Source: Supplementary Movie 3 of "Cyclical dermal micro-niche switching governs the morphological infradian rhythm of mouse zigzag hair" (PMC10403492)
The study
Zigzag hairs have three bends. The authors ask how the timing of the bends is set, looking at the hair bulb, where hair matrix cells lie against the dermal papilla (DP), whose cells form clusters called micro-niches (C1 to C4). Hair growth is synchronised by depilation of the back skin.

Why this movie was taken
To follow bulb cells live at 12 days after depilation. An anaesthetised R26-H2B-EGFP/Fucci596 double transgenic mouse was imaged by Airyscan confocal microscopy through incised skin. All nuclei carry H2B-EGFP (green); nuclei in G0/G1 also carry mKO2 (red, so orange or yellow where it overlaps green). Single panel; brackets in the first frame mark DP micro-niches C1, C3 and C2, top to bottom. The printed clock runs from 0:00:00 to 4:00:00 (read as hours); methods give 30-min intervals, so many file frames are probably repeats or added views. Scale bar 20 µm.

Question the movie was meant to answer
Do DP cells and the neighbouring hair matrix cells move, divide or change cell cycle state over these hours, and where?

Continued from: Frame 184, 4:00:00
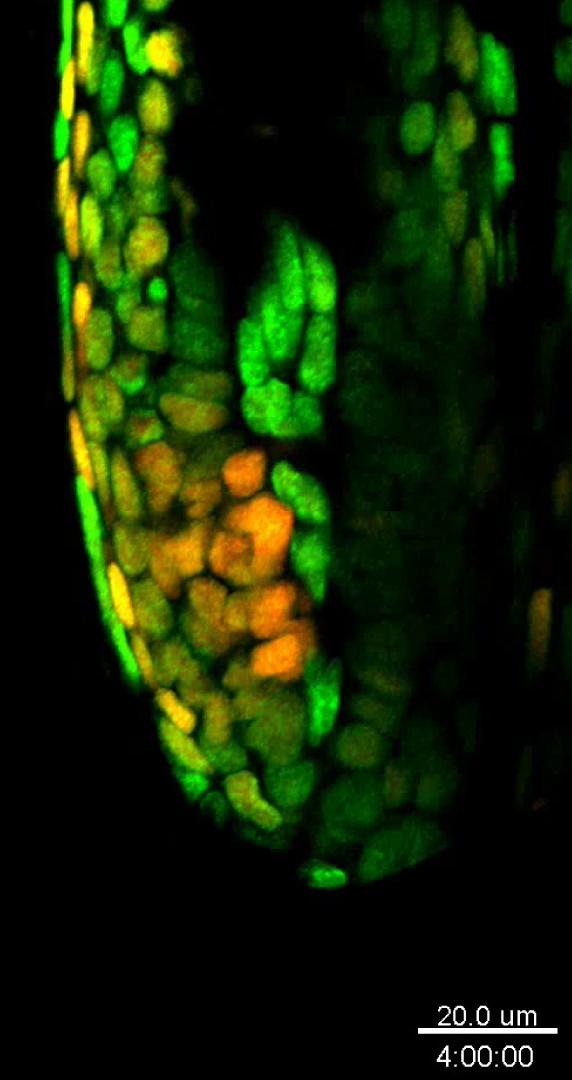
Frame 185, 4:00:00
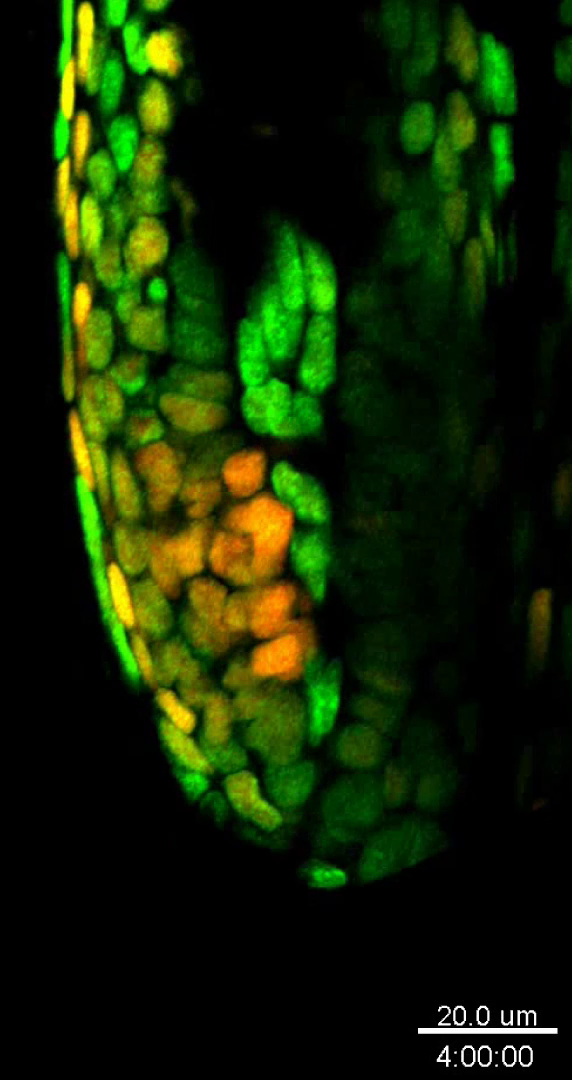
The bulb has not moved on: the clock still reads 4:00:00 and every DP and matrix nucleus keeps its place, outline and mKO2 level, so this is the same time point held and adds no evidence of movement, division or cell cycle change.

The held view does show how the G0/G1 state is organised. Within the matrix, mKO2 is strongest relative to H2B-EGFP in the cells nearest C2, weaker but clear farther out and above, and least in the dim matrix nuclei touching the upper DP cluster. Contact with the DP is therefore not enough to predict it. Thin nuclei of the outer layer, which may be outer root sheath or dermal sheath, are strong again, so a simple gradient from the DP does not fit the whole bulb. A short-range cue from C2 could still set where the state is strongest, but a cell lineage that settles there would look similar.

The far-side matrix at the same level is too dim to judge, so the movie cannot show whether the strong zone is one-sided. Likewise, the absence of clear mitosis in one optical section sampled every 30 minutes does not prove that the matrix has stopped dividing.

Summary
The hair bulb grows as matrix cells beside the DP divide, move upward and differentiate, while the DP supplies signals. The main event here is a progressive rise in mKO2, the G0/G1 reporter, through the epithelium. At 0:00 only two matrix cells beside lower C3 carry it. By 0:30 to 1:30 a cluster facing lower C3 and C2 is positive, and clear signal covers about 30% of the nuclear area there until 2:30. From 3:00 it spreads, reaching about 84% there and about half of the upper matrix and base at 4:00, with many outer-layer nuclei positive too. Recognisable nuclei gain mKO2 relative to their own H2B-EGFP while the outer C3 DP nucleus declines, so gain or focus alone does not explain it. Positive cells also change their contacts with the DP from 1:30 to 3:00, though slicing or overlap could mimic this. The DP keeps its order but not its shape: C3 rises 7–10 µm and C2 6–8 µm, while C1 rises about 4 µm and settles back. At 4:00 a small condensed nucleus appears in the upper matrix.

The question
Cell cycle: matrix cells accumulate mKO2 first beside lower C3 and C2, then widely (3:00 to 4:00), consistent with holding in G0/G1; the matrix column touching upper DP lags. Other work shows the reporter keeps rising in cells that leave the cycle (PMC3774768), but no S/G2/M marker was shown to confirm arrest. Division: I see no clear mitosis in DP or matrix, but one plane every 30 minutes could miss it. Movement: DP nuclei shift and C1–C3 compacts without visible exchange between niches, and nearby outer matrix rises about 7 µm as well, which favours shared tissue deformation. Matrix cell advance toward the DP beside C2 is suggested but unproven. The far side is too dim to judge.

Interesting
1. The G0/G1 state begins beside lower C3 and C2 and then spreads to most near-side matrix (0:30, 3:00, 4:00). C2 may give an early cue, or exposed, illuminated tissue may be stalling in G1; the 3 µm condensed body at 4:00 would fit damage, which imaging light is known to cause in other tissue (PMC11567556). High confidence in the rise, low in its cause. Test by fixing unimaged follicles at matching times, lowering the light dose, and adding EdU and an S/G2/M reporter.

2. Thin, mKO2-rich, H2B-EGFP-poor extensions reach the DP (0:30, 1:30, 2:00). Matrix cells may sample DP signals through processes. Moderate confidence in the shapes, low in the function. Test with a membrane reporter and z-stacks every few minutes, then perturb contact or signalling.

3. Lower C3's two nuclei go from oblique to side by side, and a gap of about 3 µm opens above C2 (0:00, 3:00, 4:00). In the study's 13-day movie the DP column also shortens by several µm, so this may be real remodelling, which would alter the matrix cells each niche faces, or a shared effect of incised tissue. Moderate confidence in the change, low in the cause. Test by tracking photoconverted DP cells in 3D with fixed tissue landmarks.

